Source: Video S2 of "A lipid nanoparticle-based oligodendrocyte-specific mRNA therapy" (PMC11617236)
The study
The authors test LUNAR, a lipid nanoparticle that carries mRNA, as a way to deliver mRNA into brain cells. They inject it into mouse brain and add it to separate primary cultures of different rat brain cell types.

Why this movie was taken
It is part of a comparison of cell types in culture. Primary cortical neurons from 17-day Sprague-Dawley rat embryos, used 14 days after seeding, are treated with LUNAR-EGFP mRNA. Green is the fluorescence channel; EGFP is the protein a cell makes if the delivered mRNA enters and is translated. There is one panel. The yellow clock runs from -13:15 to 0:00, probably hours:minutes; its unit and its zero point are not explained. Frame interval and scale are not stated.

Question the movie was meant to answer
Do the cultured cells make EGFP after this treatment, and if so, when and in how many cells?

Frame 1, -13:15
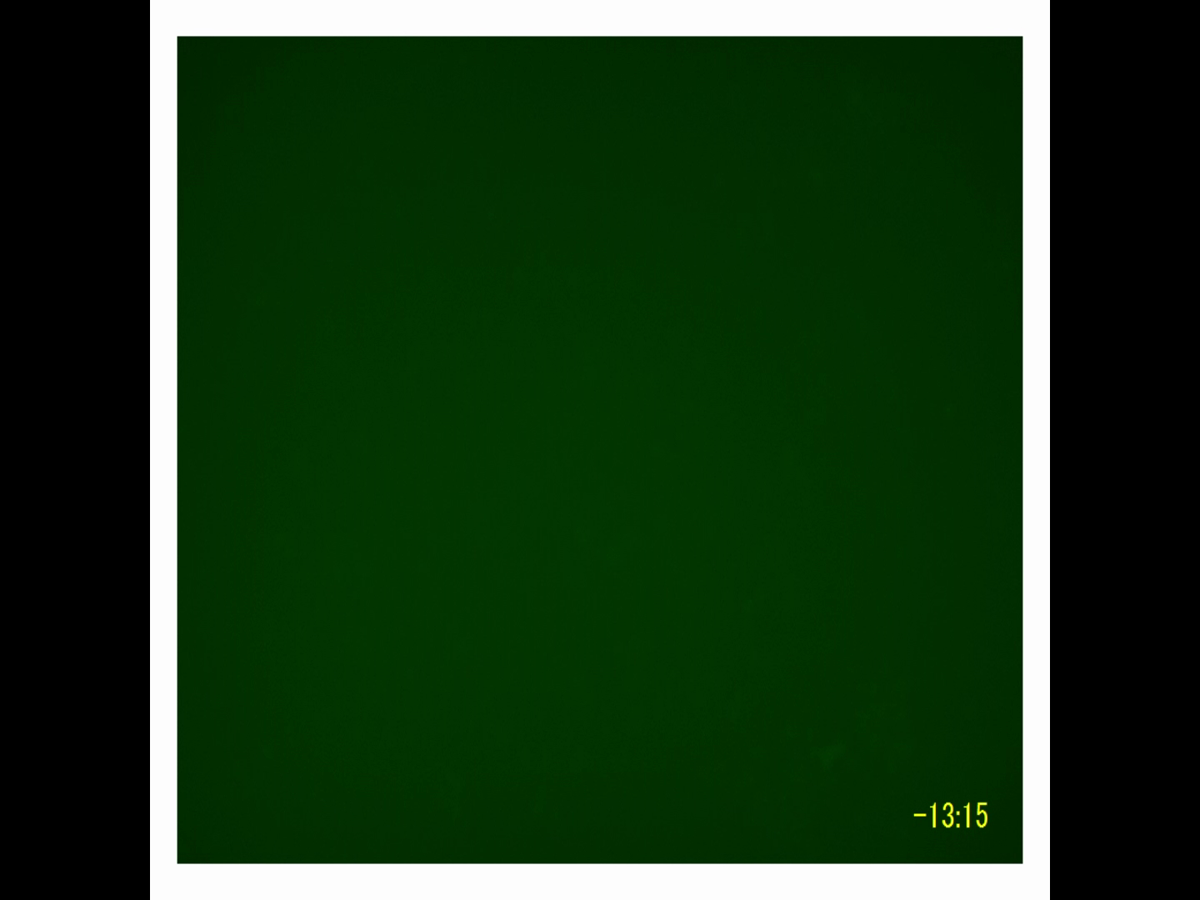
The system is a culture, most likely of rat cortical neurons two weeks after seeding, an age at which such neurons normally carry long axons, branched dendrites and working synapses. Neurons no longer divide, so a delivered gene that must reach the nucleus faces an intact nuclear envelope; mRNA avoids that barrier, because ribosomes in the cytoplasm can read it directly. From other work, lipid nanoparticles often acquire apolipoprotein E, bind LDL-family receptors and are endocytosed. As the endosome acidifies, the ionizable lipid becomes charged and disrupts the membrane, usually freeing only a small fraction of the mRNA. EGFP must then be translated, fold and mature its chromophore, so its fluorescence reports the whole chain from uptake to protein, with a lag.

At this point the cells have not made clearly detectable EGFP: no soma or neurite stands out from a diffuse haze, which is probably medium and plate background. One very faint patch low in the field could be a weakly autofluorescent cell, debris or the earliest expression. Unlabelled cells are invisible here, so this darkness says nothing about their number or health. Nor does it show whether particles have already entered, since the clock's zero is unexplained and uptake itself gives no signal.

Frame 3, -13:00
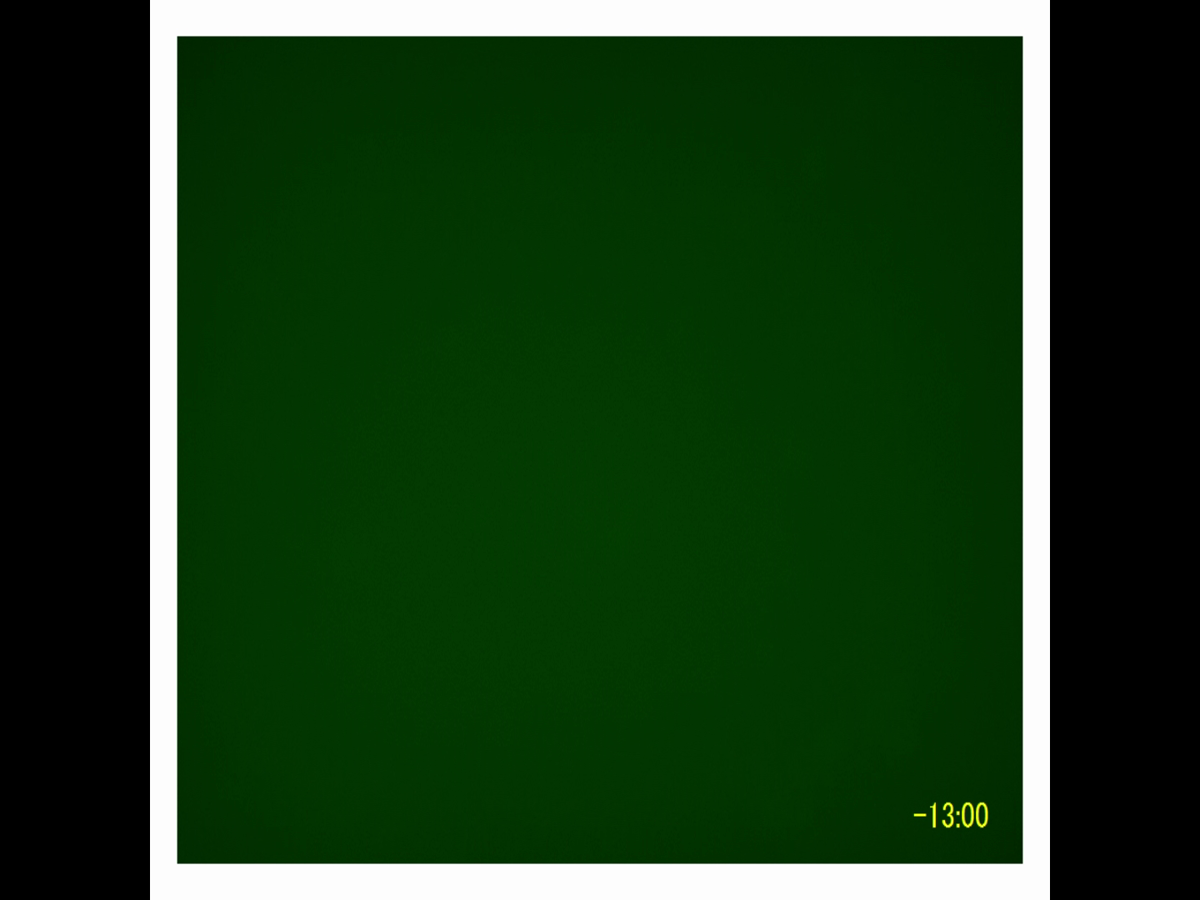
The cells still make no detectable EGFP: 15 clock units later, probably minutes, no soma or neurite rises above the haze. The faint patch low in the field is no longer distinct, but drifting debris is not needed to explain that. Several even fainter spots seen elsewhere at -13:15 are lost together with it while the haze becomes slightly stronger. Separate objects would hardly leave at the same moment, so a change of focus, field position or image quality fits better. EGFP is a stable protein, typically lasting half a day or longer in mammalian cells, so the loss cannot be normal turnover of EGFP either. The patch and the fainter spots are probably attached, weakly autofluorescent cells or clumps.

The continued darkness fits cells that have not yet met the particles, or cells in the silent steps of uptake, endosomal escape and early translation. These frames cannot separate the two. They do give a baseline with almost no cellular signal, against which later expression can be judged.

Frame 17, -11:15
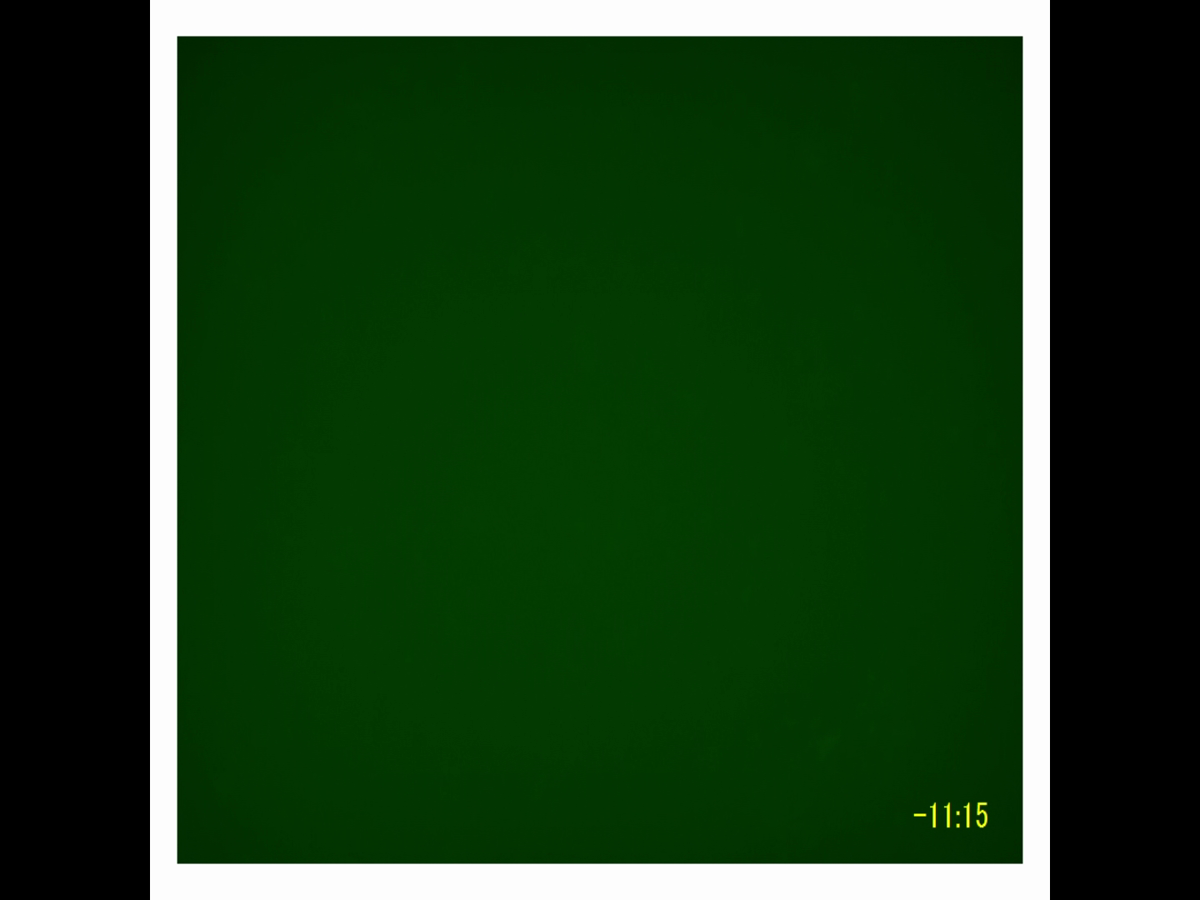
The cells still give no clear sign of new EGFP. The faint patch in the lower part of the culture is distinct again by -12:30 and stays in one place through -11:15, as an attached cell would, but its signal above the haze does not rise. A cell whose ribosomes were translating delivered mRNA should brighten, because EGFP is lost only slowly.

It is almost certainly the patch seen at -13:15. The other faint spots seen then, near the edges of the culture, also return in the same arrangement, all displaced one way by about one cell width, so the whole field shifted after the first time point. Signal that was present from the start and does not grow fits autofluorescence from flavins or lipofuscin, or a dead cell, better than the start of expression, although low EGFP made before filming cannot be excluded.

In other cultured cells, EGFP typically becomes detectable a few hours after mRNA delivery; in one lipoplex study the mean onset was about three hours, with a wide spread between cells (PMC4169511). Steady brightening at a site that was dark at the start would be the better sign of translation.

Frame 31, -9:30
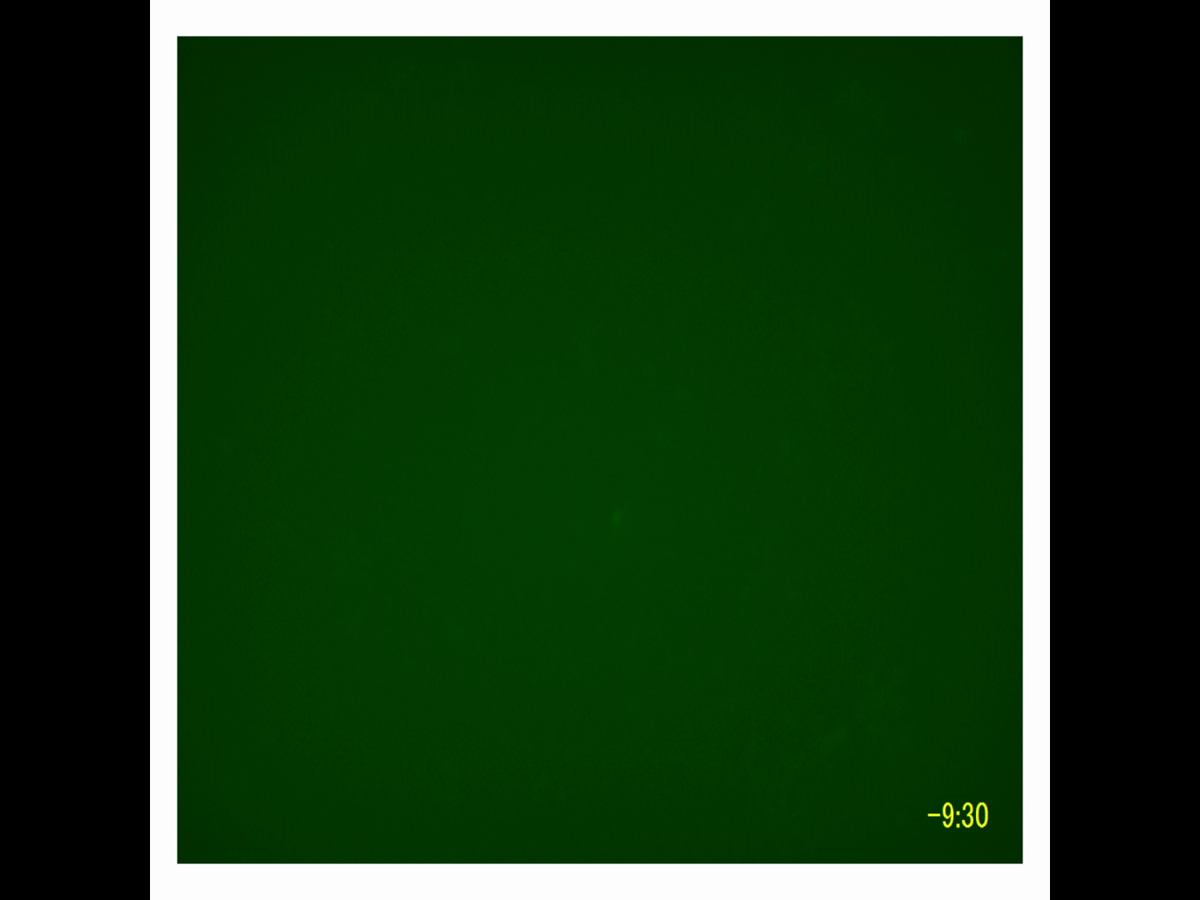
A first cell has probably begun to accumulate EGFP. A compact signal near the centre of the culture, absent at -11:15, rises just above the haze at about -10:30 and has more than doubled by -9:30, without moving. This gradual rise in place, at a site that was dark at the start, is what translation outpacing protein loss would produce; debris settling onto the cells would more likely appear abruptly. A dying cell growing autofluorescent is still possible. At -9:45 a very faint streak leaves the upper right of the cell body, perhaps a process beginning to fill.

The patch low in the culture persists at nearly the same strength it has had since -12:30, so it behaves like a standing autofluorescent cell rather than a second expressing one. The diffuse signal beside it resolves into weak spots, where faint spots were already hinted at in the first frame.

Two other weak signals emerge from about -10:15 to -10:00 near the culture's right and upper right edges, also at places that were dark before. They may be further cells starting to translate, a little later than the central one. Cells probably differ in how many particles they took up and when enough mRNA escaped their endosomes, though differences in translation rate would look the same here.

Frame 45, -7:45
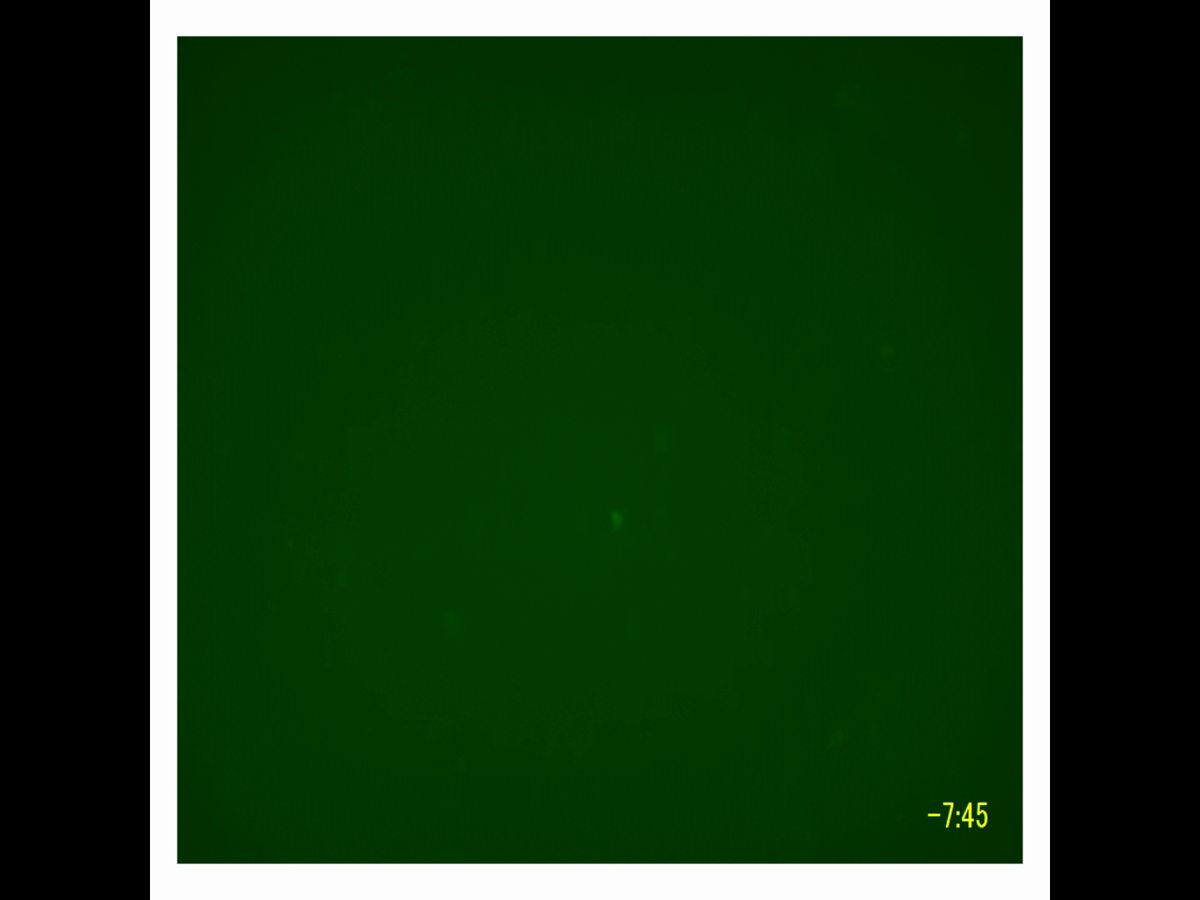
The cell near the centre is now very probably making EGFP: its signal above the haze climbs in place by about two and a half times from -9:30, and nearly all of that gain is made by -8:15. At -9:00 a thin, short process is visible, leaving the upper right of the cell body for about one to two cell lengths, so soluble EGFP, or some other fluorescent material, is filling it. By -8:15 only a stub is distinct. The process may have withdrawn, or it may simply lie near the detection limit. A short process fits an attached neuron or glial cell rather than debris.

More cells are following. At least four fainter sites gain signal through this interval: two to the lower left of the central cell, one just to its upper right, and one farther right that was first hinted at around -10:15. The haze is about the same at -7:45 as at -9:30, so this is real gain rather than better contrast. Such scattered, staggered brightening would fit separate uptake and endosomal escape in each cell, though slowly rising autofluorescence is not excluded.

The patch low in the culture keeps its strength, as it has since early in the film, and so still looks autofluorescent.

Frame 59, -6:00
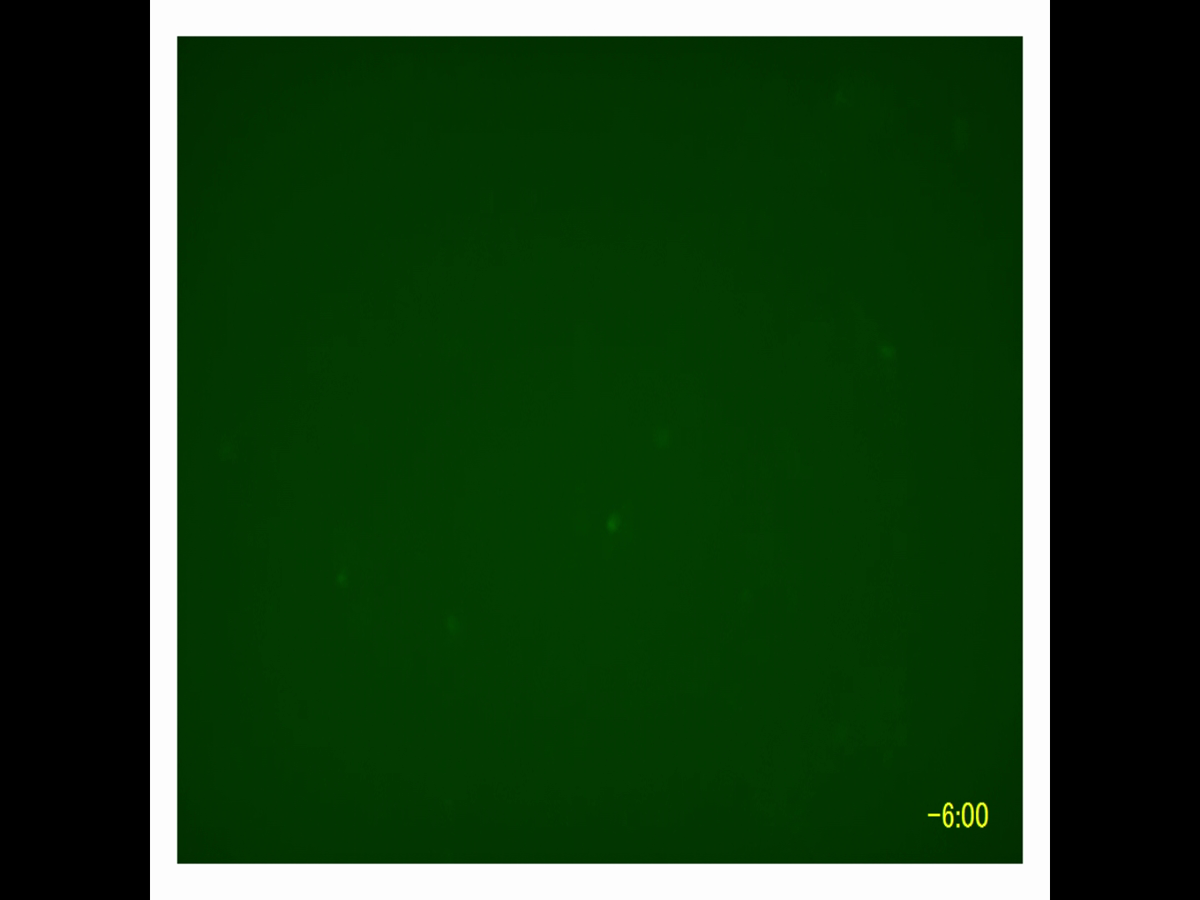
Several more cells are probably translating the delivered mRNA, though weakly. The two cells to the lower left of the central one, the one just to its upper right and the one farther right all gain signal from -7:45 to -6:00; the farthest on the lower left roughly triples. The haze ends only slightly stronger than it began, so these cells are gaining fluorescence of their own, most simply as EGFP made faster than it is lost. Rising autofluorescence in stressed cells is a weaker alternative. A fainter cell near the left edge also gains. The patch near the lower edge, present since the start, has instead become less distinct.

The cell farther right changes from an elongated to a compact, round form by about -6:30 as it brightens, which may mean that it is rounding up.

The central cell has stopped brightening. Around -7:30 to -7:00 it shifts by more than half its own width, tilts and dims briefly, while its neighbours stay put, and its short process is no longer distinct. It is therefore moving or loosely attached, and its health is uncertain. EGFP synthesis may have stopped or may roughly balance loss. Most of the culture remains dark.

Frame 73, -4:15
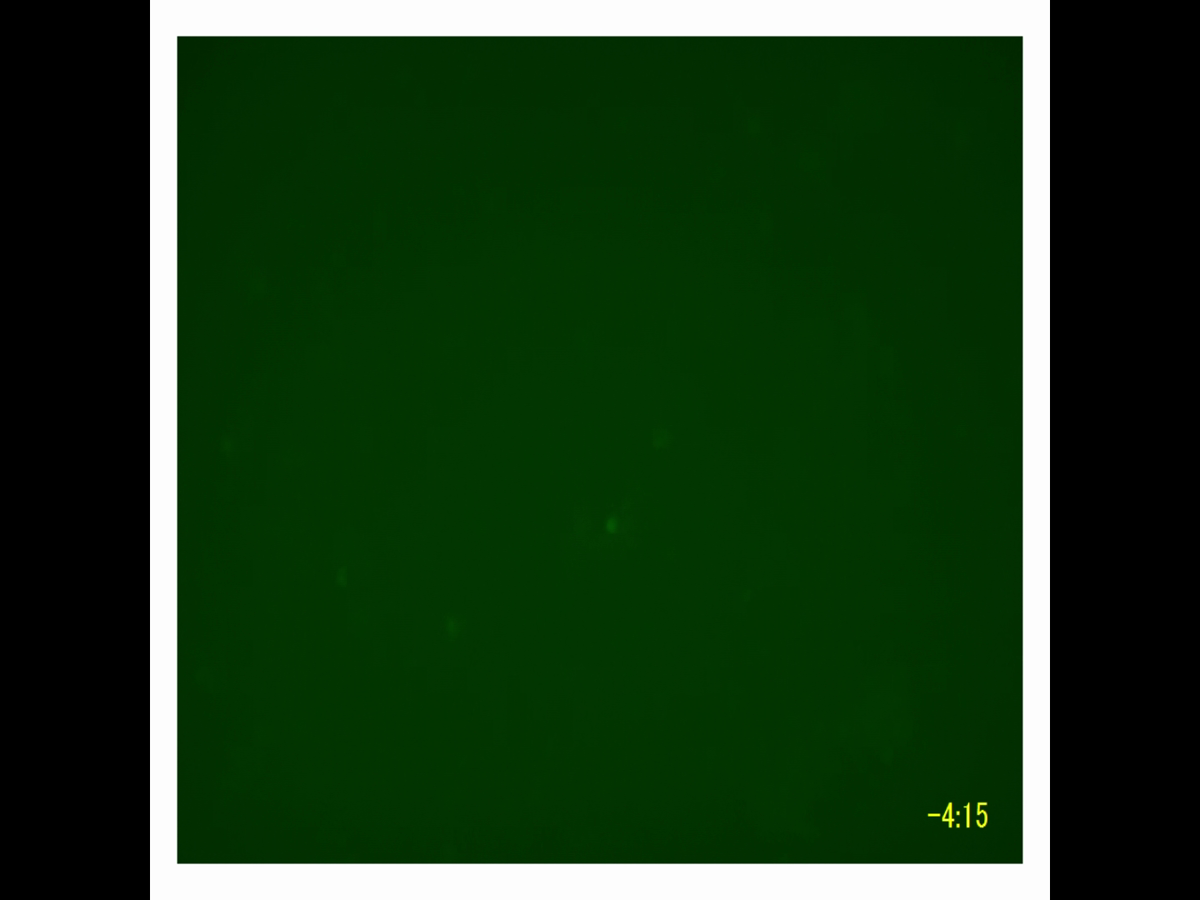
One probably expressing cell is lost, while the others roughly hold their EGFP. The cell farther right of the central one, which had brightened for about four clock units, is still strong at -5:30 and gone at -5:15, leaving only a faint residue. Normal turnover of EGFP takes many hours, so this cell probably detached, or its membrane ruptured and released its soluble EGFP. In neurons, rounding of the soma and then disappearance of the fluorescent cell are recognised signs of death (PMC9449453), and this cell had already become compact before it vanished. The sudden loss does not count against earlier expression; it suggests that at least some bright cells here are unhealthy. A weaker spot near the upper right edge fades over the same period.

The central cell stays compact and flat. Three fainter cells, two on its lower left and one just to its upper right, keep their positions to -4:15; the farthest on the lower left loses about a quarter of its signal. A weak cell near the left edge becomes slightly clearer.

Very faint spots flank the central cell, most clearly at -4:30 and -4:15. They were already hinted at by -6:00 at the same sites, so they are more likely neighbouring cells than EGFP entering new processes. Most of the culture remains dark.

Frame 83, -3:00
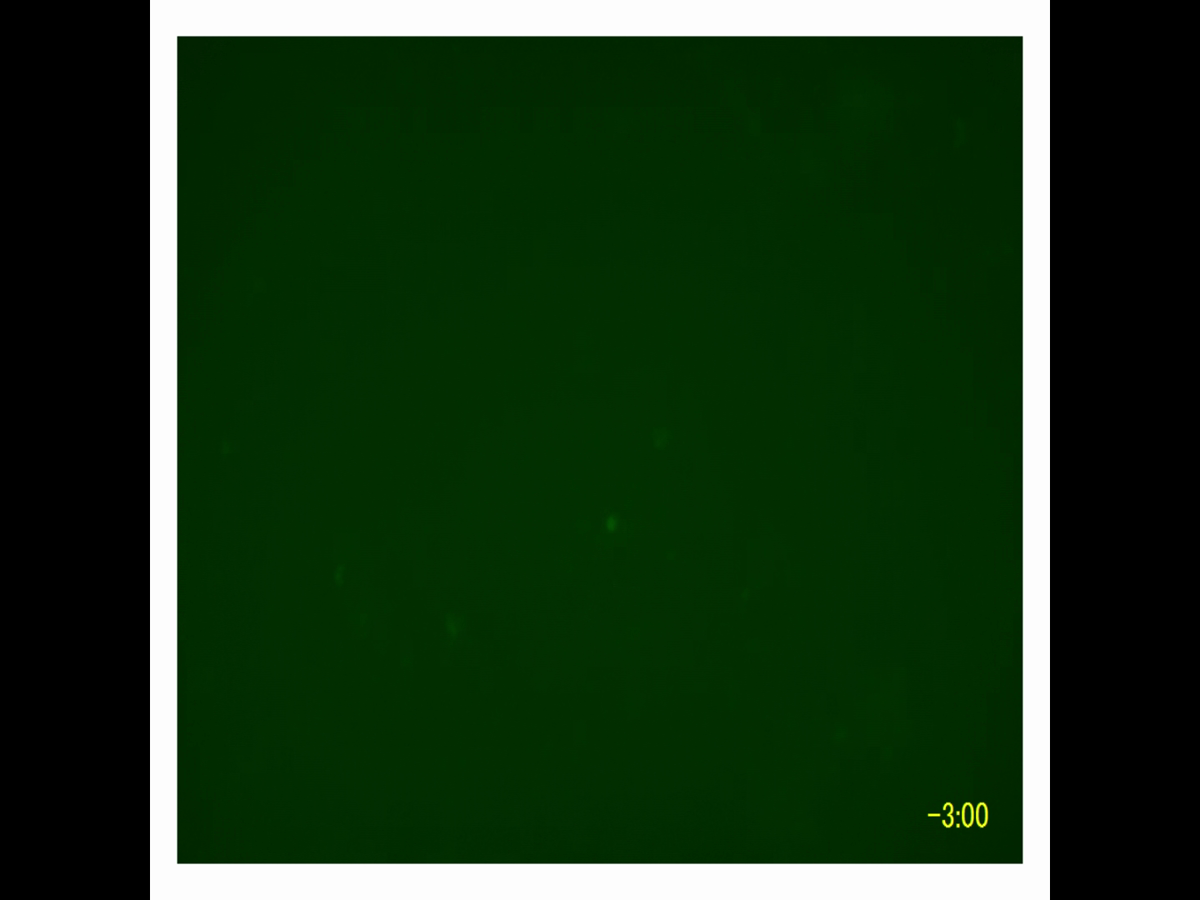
Few cells hold detectable EGFP, and none clearly gains more. The central cell and its three fainter companions keep their places and their strength above the local haze to -3:00, while the haze itself falls by about a tenth. Because the cells do not dim with it, weaker illumination is an unlikely cause; fluorescent compounds in the medium may be bleaching or breaking down.

The central cell has now stayed nearly flat for about five clock units, probably hours. I earlier read such a plateau as translation balancing loss, but EGFP typically lasts half a day or longer, so a cell that had almost stopped making it would look nearly as flat over this time. Exhausted mRNA, little further endosomal escape or an unhealthy cell could each explain that, and bleaching could hide slow synthesis.

The faint spots flanking the central cell remain at the same sites at -3:00, which supports neighbouring cells rather than filling of its processes. The broad, grainy cluster toward the lower right, seen since well before -4:00, varies from one time point to the next without a lasting gain over this interval, so it is not yet convincing as a group of expressing cells.

